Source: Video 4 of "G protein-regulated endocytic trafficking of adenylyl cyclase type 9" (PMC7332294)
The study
The authors use HEK293 cells to ask where adenylyl cyclase isoforms AC1 and AC9 are located and what they contribute to cAMP production triggered by the beta-2 adrenergic receptor (β2AR).

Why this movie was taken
It compares cAMP signals in living cells with and without AC9 knockdown. Cells express pGloSensor-20F, a luciferase sensor whose luminescence rises reversibly with cAMP. This is a whole-plate luminescence camera view in greyscale, not microscopy: each yellow circle marks one well, and single cells are not resolved. Columns 1-2: control siRNA; columns 3-4: AC9 siRNA. All wells had 100 nM isoproterenol (iso, β2AR agonist) for 20 min before imaging. Immediately before imaging, the top row received 10 µM alprenolol (alp, membrane-permeant antagonist) and the middle row 10 µM CGP12177 (CGP, membrane-impermeant antagonist); the bottom row is iso only. The printed clock runs 0 to 199 sec over 200 frames, although the methods state one image every 10 s, so true timing is uncertain. No scale bar.

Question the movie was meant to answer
How does luminescence in each well change over time, and does it differ between antagonist treatments and between control and AC9 siRNA?

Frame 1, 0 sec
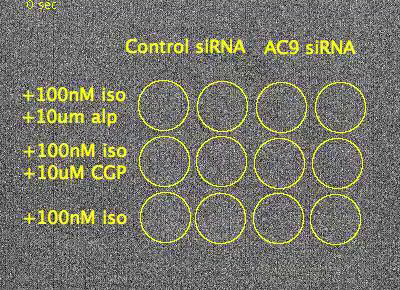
Each well holds a population of HEK293 cells whose β2ARs, when bound by isoproterenol, activate Gs. Gs stimulates adenylyl cyclases to make cAMP, phosphodiesterases degrade it, and pGloSensor-20F luciferase reports the balance as light that can rise or fall. Earlier work indicates that activated β2ARs are also internalised and can signal through Gs from endosomes, so after 20 min of agonist both surface and internal receptors could be feeding the cyclases. The antagonists separate these pools: alprenolol crosses membranes and should block both, whereas CGP12177 should block only surface receptors, leaving any endosomal contribution. Depleting AC9 then asks how much of each cAMP signal depends on that isoform, with AC1 and other cyclases still present.

The cells should already have been stimulated, but this frame does not show their cAMP state: no well clearly stands out, and the control iso-only wells are at most marginally above the rest. Because even they are dark, this cannot be read as antagonist block or AC9 loss. The first exposure may have captured too little light, or sensor output may not have built up. Truly low cAMP is also possible: in HEK293 cells with endogenous β2AR, isoprenaline responses peak within about 2-5 min and then fall back toward baseline (PMC10952559). The frame gives no usable starting level.

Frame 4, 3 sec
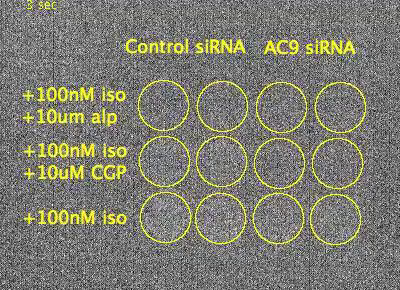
The iso-only cells with control siRNA are starting to report cAMP. Both replicates lift to a similar, small degree above the other wells, and the excess grows over successive frames. With no antagonist present, isoproterenol can keep both surface and internal β2ARs coupled to Gs, so cyclases can outpace phosphodiesterases and more sensor can bind cAMP.

The alprenolol wells have not risen, as expected if all receptor pools are blocked, but a signal below detection would look the same. The control CGP wells may be slightly brighter than the alprenolol wells, too weakly to claim endosomal signalling. The iso-only AC9-depleted wells have begun to rise in both replicates, with about half the excess of the controls. That could mean slower cAMP production without AC9, but differences in cell number or sensor could also delay the light.

A rise from near background fits a signal that was still building, though whether cAMP itself or the sensor's light output is limiting remains unclear.

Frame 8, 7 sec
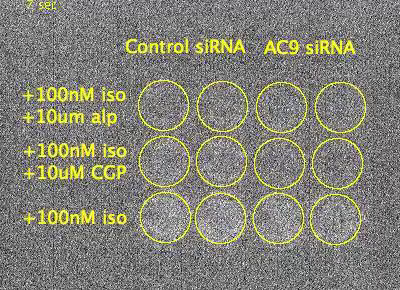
The control cells now report cAMP in two conditions, and the antagonists are separating. Iso-only control wells rise steadily in both replicates. The CGP control wells brighten to rather more than half that level, while all four alprenolol wells have only begun to lift, to roughly 30% of it. Because CGP should reach only surface β2ARs, the light that CGP cells give beyond alprenolol cells fits internalised receptors still driving Gs and cyclases. Incomplete surface block could also contribute. CGP's partial agonism is a weaker alternative, since in a sensitive β2AR reporter assay alprenolol was about as strong a partial agonist as CGP12177 (PMC12764437), yet its wells are dimmer.

The AC9-depleted cells lag. Their iso-only wells have risen, but carry about 80% of control light, and their CGP wells are no brighter than the alprenolol wells. This hints that AC9 supports part of the response, with other cyclases supplying the rest.

Light climbs even where alprenolol should block every receptor pool, so part of the rise is probably sensor output building up, or antagonist that has not yet acted, and the slope need not mean rising cAMP.

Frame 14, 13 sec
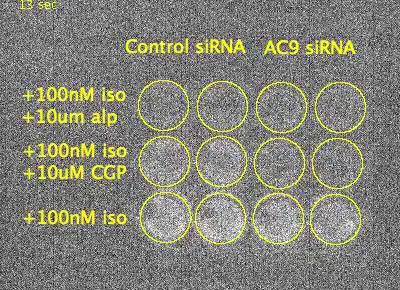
The cells are still reporting more cAMP, and AC9 depletion costs them most when surface receptors are blocked. With isoproterenol alone, control wells brighten further and both AC9-depleted replicates climb to about 90% of control. Other cyclases can therefore probably carry much of the response when all receptor pools are active.

Under CGP, control cells reach about 60% of the iso-only level. AC9-depleted cells under CGP brighten too, but only as much as alprenolol-treated cells, so almost no CGP-resistant signal remains without AC9. Fewer cells or less sensor should lower iso-only and alprenolol light as well, and neither shows a comparable loss, so that explanation looks unlikely for most of the difference. The pattern fits internalised β2ARs relying more on AC9.

Alprenolol wells have risen alike under both siRNAs, to about 30% of iso-only light. Receptors that the antagonist has silenced should not be driving this, so it is probably a shared floor of basal cAMP, sensor build-up and leftover cAMP, on which the AC9-dependent signal sits.

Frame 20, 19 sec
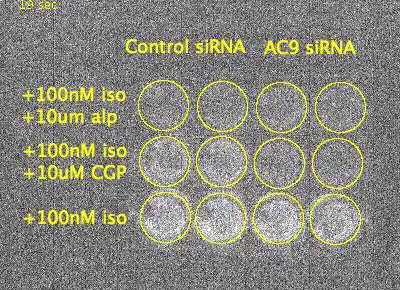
The cells raise their light further in every condition, and AC9 depletion makes little difference when surface and internal β2ARs are both available. The first AC9-depleted iso-only replicate now matches control and the second reaches about 90% of it, so most of the earlier deficit was slower build-up, with a small loss or well-to-well variation left in one well. Cyclases other than AC9, or AC9 left after knockdown, can apparently sustain most of this response.

Under CGP, control cells gain about another quarter and sit near two-thirds of the iso-only level. AC9-depleted cells under CGP rise only in parallel with the alprenolol cells: one replicate stays level with them and the other only slightly above. The selective loss strengthens the case that signalling from internalised receptors depends on AC9. It remains indirect, because the source of the CGP-resistant signal is inferred from which membranes the antagonist crosses.

Alprenolol wells glow equally under either siRNA, although those with control siRNA lie next to much brighter CGP wells. Light spilling from neighbours is therefore unlikely to be their main source, and a basal sensor output common to all wells is more probable.

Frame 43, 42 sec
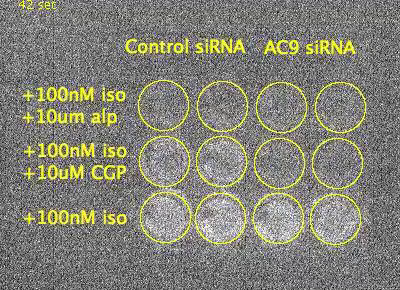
The cells reach their maximum light and begin to lose it. All wells peak together near 20-26 sec, and iso-only wells then dim by about 12-14% by the end of the interval under either siRNA. If frames were 10 s apart, that peak would fall near 4 min. Control CGP wells dim by a similar 11%, and alprenolol wells by about 20%. Because wells without antagonist fade too, antagonist action alone cannot explain this. Phosphodiesterases, which PKA can stimulate, and β2AR desensitization could be tipping the balance toward cAMP loss; in other HEK293 cells, phosphodiesterase inhibitors prolong the fall of this type of sensor signal (PMC10952559). A peak shared even with alprenolol-blocked cells, however, points to a change in luciferase output as part of the cause.

AC9-depleted cells under CGP peak and wane with the alprenolol cells, one replicate level with them and the other slightly brighter. At the peak they carry only about an eighth of the light that control CGP cells add above alprenolol. Slow build-up is therefore an unlikely reason for their weak signal, which supports a lasting dependence on AC9 when surface receptors are blocked. Their iso-only counterparts remain close to control, so the loss is still selective.

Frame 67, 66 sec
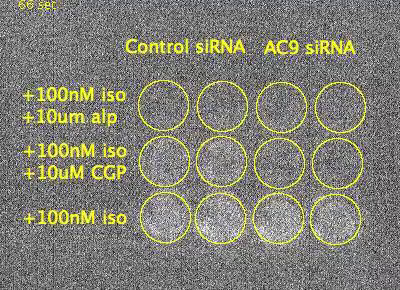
The cells are now losing light in every condition. All four iso-only wells dim by about a quarter to a third under either siRNA, so the fall does not appear to need AC9. Receptor desensitization and PKA-stimulated phosphodiesterases remain plausible causes, but alprenolol-blocked cells fade over the same period, so substrate running down or luciferase losing activity may contribute too.

Control cells under CGP fade by about 30%, yet both replicates still give more than twice the light of the alprenolol wells. This probably reflects continuing cAMP production rather than only leftovers from pre-stimulation: the alprenolol cells had the same 20 min of agonist, and their dimmer light marks how much can remain when every receptor pool is blocked. Internalised β2ARs could supply that production. If frames were really 10 s apart, this persistence spans about 4 min, making slow clearance less likely still.

AC9-depleted cells under CGP decline alongside the alprenolol cells, at or just above their level. The gap to control narrows only because control cells fade, so it does not show recovery of AC9-independent signalling.

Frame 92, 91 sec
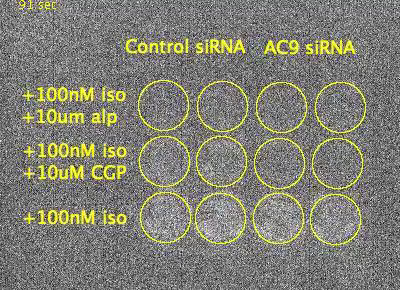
The cells keep losing cAMP signal smoothly, with no sharp drop. The iso-only wells dim by about a fifth, retaining roughly half their peak light. The first AC9-depleted replicate matches control and the second sits about 15% lower, so cyclases other than AC9, or residual AC9, can sustain most of this response through the decline as well as the peak.

Control cells under CGP still give more than twice the light of the alprenolol wells, but they are fading somewhat faster than iso-only cells. Their excess over alprenolol is about half its peak value, against about 57% for iso-only control. This small difference is what a draining internal pool would produce: in other work, internalised β2ARs recycle to the surface, where here CGP would block them and prevent fresh activated receptors from replenishing endosomes. Sensor rundown shared by all wells would not by itself make the rates differ, although with two wells per condition the difference is suggestive only.

AC9-depleted CGP wells remain at the alprenolol level or just above it. Control stays clearly brighter, so the dependence on AC9 still shows, though less strongly than at the peak.

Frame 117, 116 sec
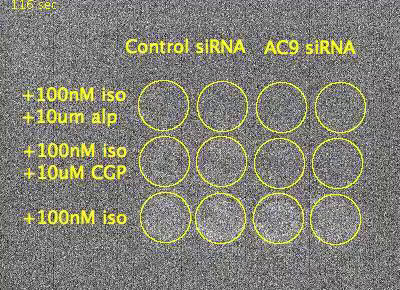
The cells continue their gradual loss of cAMP signal. All four iso-only wells dim by about another fifth and remain clearly above background, with the AC9-depleted pair at or modestly below control. Phosphodiesterases usually clear cAMP within minutes once production stops, so if frames are about 10 s apart, cyclases must still be making it. In other work, GRKs and arrestin desensitize β2ARs without silencing every receptor, which could leave such a reduced output, although sensor rundown could give the same smooth decline.

Control cells under CGP keep a small excess over the alprenolol wells in both replicates. It flickers between frames, but averaged over several frames it persists at a little over a third of its peak value, while iso-only control cells keep nearly half of theirs. The signal that survives CGP is therefore still draining faster than the unopposed response, as expected if internalised receptors are not being replenished from the blocked surface. AC9-depleted CGP wells stay close to the alprenolol wells, which show no recovery that would suggest receptors escaping the antagonist.

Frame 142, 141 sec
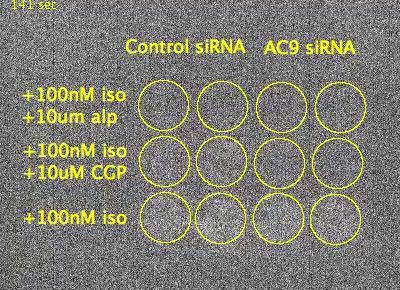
The cells hold a weak, slowly waning cAMP signal, with no new phase of the response. All four iso-only wells dim by about 13-15%, less than before, and stay above background, with AC9-depleted cells slightly dimmer than control at most. Receptors, Gs and the remaining cyclases are therefore probably still partly offsetting phosphodiesterase activity at a reduced level, although gradual loss of luciferase output could produce the same slope.

Control cells under CGP keep an excess over the alprenolol wells in both replicates, nearly unchanged across this interval at about a third of its peak value. Such persistence fits a small internalised β2AR pool that still drives cyclases, so any draining of the endosomal pool is incomplete. AC9-depleted CGP wells stay close to the alprenolol wells, which have now faded almost to background, leaving the AC9 comparison unchanged.

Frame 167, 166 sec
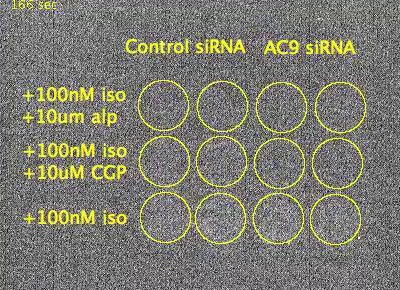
The cells show no new phase of the response, but the decline continues. The iso-only wells lose about another 15-20% and stay above background, so cAMP production probably continues at a low level when isoproterenol acts unopposed. AC9-depleted cells keep the same relation to control as at the peak, one replicate matching it and the other slightly lower, so AC1, other cyclases or residual AC9 may be carrying this late output. With so little light left, a modest AC9 contribution could go unseen, and the match near the peak remains the better evidence.

Control cells under CGP lose proportionally more. Their excess over the alprenolol wells falls to about a fifth of its peak, while iso-only control cells keep about a third of theirs. It remains present in both replicates when several frames are averaged, so signalling from internalised β2ARs appears weakened rather than ended. AC9-depleted CGP wells and the alprenolol wells are close to background, with no sign of late recovery.

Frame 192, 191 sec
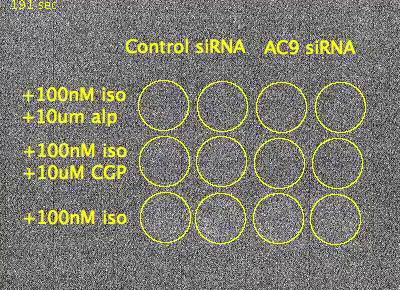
The cells keep the same slow course. The iso-only wells lose roughly another fifth and keep a weak excess over background under either siRNA, so isoproterenol-activated β2ARs are probably still driving enough cyclase activity to offset part of the phosphodiesterase breakdown. Averaged over several frames, the two AC9-depleted replicates remain near 95% and 80% of control, much as earlier in the decline, so no late dependence on AC9 emerges.

Control cells under CGP hold a small, steady excess over the alprenolol wells in both replicates, without further loss across this interval. A small internalised β2AR pool may still be signalling, though incomplete surface block by CGP is not excluded. AC9-depleted CGP wells and the alprenolol wells stay near background with no delayed rise. The case for AC9 supporting the CGP-resistant signal still rests mainly on the difference near the peak.

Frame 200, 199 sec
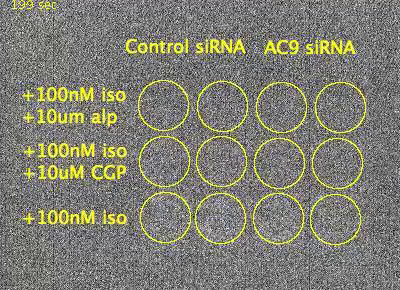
The cells end the movie with little further change. All four iso-only wells keep about a fifth of their peak light, so β2ARs left free to bind isoproterenol are probably still driving some cyclase activity against phosphodiesterases. Control cells under CGP stay slightly above the alprenolol wells in both replicates, and neither the AC9-depleted CGP wells nor the alprenolol wells recover.

Over the whole movie, AC9 depletion spared most of the iso-only signal but removed nearly all of the CGP-resistant one, leaving those cells close to the alprenolol level. This fits internalised receptors depending on AC9 while AC1 or other cyclases support the surface response. The inference rests on two wells per condition, and CGP's partial agonism, though similar to alprenolol's in a reporter assay (PMC12764437), is not excluded. Alprenolol-blocked cells also rose and fell, so part of the time course is probably not receptor signalling. Without a cAMP-independent luciferase control, the decline cannot be divided between receptor desensitization, phosphodiesterase activity and sensor rundown.

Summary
HEK293 cells make cAMP when isoproterenol-bound β2ARs activate Gs and adenylyl cyclases; phosphodiesterases degrade it, and pGloSensor-20F reports the balance. Alprenolol should block surface and internal receptors, whereas CGP12177 should block only surface receptors. By the printed clock, no well stood out clearly at 0 sec despite 20 min of agonist. Iso-only cells began to rise around 3 sec, and by 7-13 sec every condition was brightening. All wells peaked near 20-26 sec: control CGP cells at about two-thirds of iso-only light, alprenolol cells at about 30%. AC9-depleted iso-only cells lagged at first but came within about 10% of control by 19 sec, while AC9-depleted CGP cells rose only to about the alprenolol level. All conditions then declined smoothly. Iso-only cells kept about half their peak light at 91 sec and a fifth at 199 sec, when control CGP cells kept only a small excess over alprenolol. Internalised β2ARs probably rely on AC9, while other cyclases or residual AC9 sustain the iso-only response. Other work reports that β2AR activation sends AC9 to endosomes in HEK293 cells (PMC11436756).

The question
The movie largely answers this. Luminescence rose and then faded slowly in all wells, including the alprenolol wells. In control cells it ranked iso-only, then CGP, then alprenolol, from about 7 sec to the end. AC9 siRNA removed almost 90% of the light that CGP cells gave above alprenolol at the peak, left iso-only light within about 10% of control, and made no difference under alprenolol. That last match argues against fewer cells or less sensor in AC9-depleted wells. The CGP-resistant excess faded faster than the iso-only excess: 37% against 47% of peak at 116 sec. Two wells per condition, uncertain timing, no usable starting level and no constitutive luciferase limit the result, and the endosomal source is inferred from antagonist permeability. In the companion receptor movies, the active-β2AR marker Nb80 leaves internal structures over a few minutes after alprenolol but stays there after CGP.

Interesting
1. AC9 loss removed the CGP-resistant signal without lowering iso-only light by a similar amount. If surface and internal signals simply added, iso-only excess over alprenolol should have fallen by nearly half; it fell by about 7%. Surface cyclases may compensate, or the sensor may saturate. CGP's partial agonism is less likely, since alprenolol's is similar in a reporter assay (PMC12764437). I am fairly sure of the mismatch, not its cause. Test with lower isoproterenol, CGP alone, endocytosis block and AC9 rescue.

2. Light climbed from near background even under alprenolol, on the same schedule as iso-only wells. Sensor or substrate build-up seems likelier than new receptor-driven cAMP, though antagonist still acting on internal receptors could add to it. I am sure of the rise, unsure of its cause. Test by imaging from before agonist, alongside a constitutive luciferase and unstimulated cells.

3. Iso-only cells declined similarly with or without AC9, and alprenolol cells declined too. Desensitization or phosphodiesterase activity could act independently of AC9, and phosphodiesterase inhibitors prolong such falls in other HEK293 cells (PMC10952559), but sensor rundown probably contributes. Confidence in any one cause is low. Test with phosphodiesterase inhibitors, GRK inhibitors and a late forskolin challenge.

